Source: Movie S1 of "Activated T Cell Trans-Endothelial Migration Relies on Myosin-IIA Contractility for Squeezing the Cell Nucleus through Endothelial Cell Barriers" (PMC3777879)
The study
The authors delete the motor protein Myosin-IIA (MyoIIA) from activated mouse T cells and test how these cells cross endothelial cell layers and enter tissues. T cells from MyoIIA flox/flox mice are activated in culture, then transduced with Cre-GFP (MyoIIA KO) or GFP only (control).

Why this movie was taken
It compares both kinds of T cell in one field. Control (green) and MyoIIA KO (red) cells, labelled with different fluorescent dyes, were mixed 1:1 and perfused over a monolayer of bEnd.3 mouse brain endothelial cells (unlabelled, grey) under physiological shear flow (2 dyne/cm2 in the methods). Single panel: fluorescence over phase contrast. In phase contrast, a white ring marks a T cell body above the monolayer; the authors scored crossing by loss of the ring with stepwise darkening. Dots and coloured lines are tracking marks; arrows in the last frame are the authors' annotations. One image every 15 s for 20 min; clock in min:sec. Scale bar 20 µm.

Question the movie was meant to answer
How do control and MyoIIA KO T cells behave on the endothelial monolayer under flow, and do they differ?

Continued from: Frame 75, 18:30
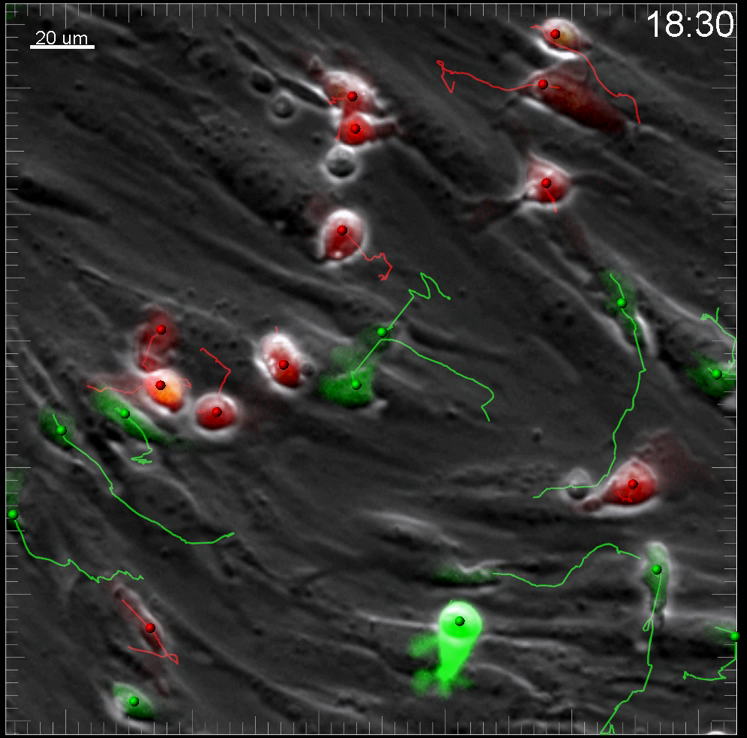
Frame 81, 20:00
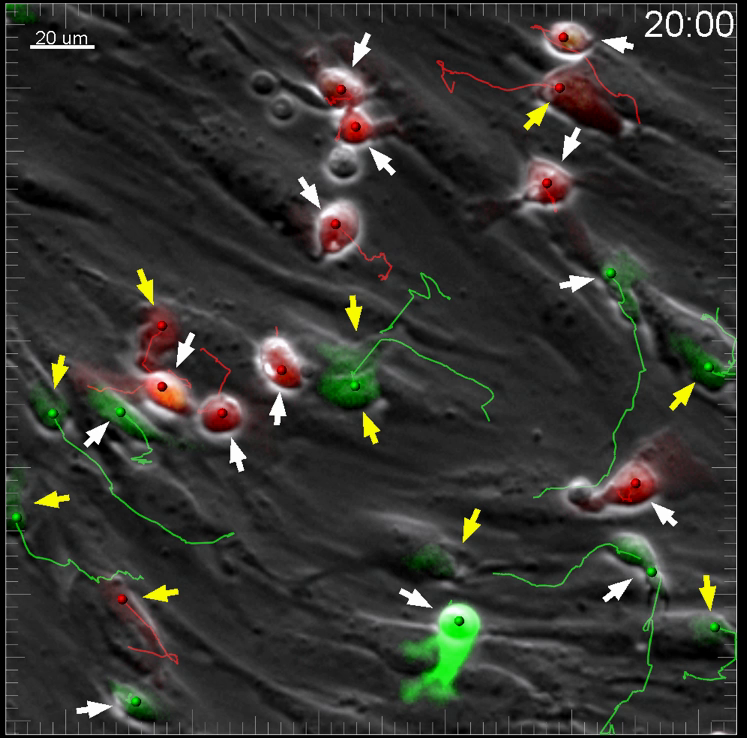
Control cells keep crawling while most KO bodies stay above the endothelium. The dark control that passed the brightest one moves about 11 µm and broadens, and two dark controls near the centre come to overlap. The brightest KO cell in the left cluster lengthens a faint process sideways, but its ringed body holds still, again separating protrusion from body transfer.

The authors' arrows, whose meaning I infer from the rings, seem to mark crossed cells (yellow) and uncrossed cells (white): 7 of 12 controls against 3 of 12 KO cells. The three marked KO cells are the clustered, upper-edge and lower-edge ones that lost their rings between about 15:00 and 17:45, whereas six of the seven marked controls had lost theirs by about 07:00. MyoIIA thus probably makes crossing faster and more often complete without being indispensable, perhaps by squeezing the body and nucleus through or retracting the rear.

The control that travelled far beyond the large round KO cell gets a white arrow, so a weak ring plus long travel does not by itself establish crossing.

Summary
Activated T cells resist shear by adhering to brain endothelium, then crawl, probe with flat fronts and pull their bodies underneath. Probing probably relies on actin; bringing the body through seems to be helped by MyoIIA. From 00:00 to 00:30 both genotypes attached, while one untracked control kept slipping downstream until about 01:15. By 02:30 both sent out phase-dark fronts. By about 07:00 several controls had darkened, lost their rings and kept crawling, probably beneath the monolayer. From 06:30 to 13:30 many KO cells extended dark processes while their ringed bodies stayed above. One control that had withdrawn two fronts opened a third from about 11:45 and lost its last ring between 14:15 and 14:45. Three KO cells followed late: one in the left cluster lost its ring by about 15:30, one near the lower edge by about 17:30 and one near the upper edge by 17:45. At 20:00 the authors' arrows, as I read them, mark 7 of 12 controls and 3 of 12 KO cells as crossed. The brightest control never brought its body through, so MyoIIA does not guarantee crossing.

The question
They differ, and the movie answers this partly. Both genotypes adhere, protrude and can crawl, but controls more often carry the body after the front, darken and migrate farther. KO cells more often stay ringed with processes extended, best seen at 13:30 and 20:00; 06:00 shows the early control crossings. KO crossings were also later: six of the seven marked controls lost their rings by about 07:00, all three marked KO cells only from about 15:00. The defect therefore looks like slow, inefficient completion rather than failed attachment or probing, and it is not absolute. The arrow counts are too small for certainty (Fisher's exact test, P about 0.2). Arrow meanings are inferred, some dark controls are marked uncrossed, ring loss can be gradual, and neither nucleus, force nor remaining MyoIIA in each cell is visible.

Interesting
1. One KO cell below the two at the upper edge holds dark processes in several directions from 13:30 to 20:00 without moving. MyoIIA may let one front win by retracting rivals; the upper-edge KO cell that crossed had first thinned one of its two processes. Moderately sure of the pattern, unsure of the cause: adhesion could trap it. Test: count fronts per cell, with actin and active-LFA-1 reporters and MyoIIA rescue.

2. Many controls and some KO cells travel roughly opposite to the early slipping cell, including a ringed lower-right control exposed to flow. They may sense shear: on ICAM-1, and at first on endothelium, CD4 T cells migrate upstream through LFA-1 (PMC6527389). Moderately sure; endothelial alignment could also guide them. Test: reverse or stop flow, and block LFA-1.

3. Two controls' paths converge near the centre: the second abandons fronts elsewhere, opens a new one toward the first from about 11:45, and loses its ring there at 14:15–14:45, after the first has crossed. The first may have left a permissive route, or both chose one weak site. Low confidence. Test: label endothelial junctions and compare repeated crossings with random site choice.

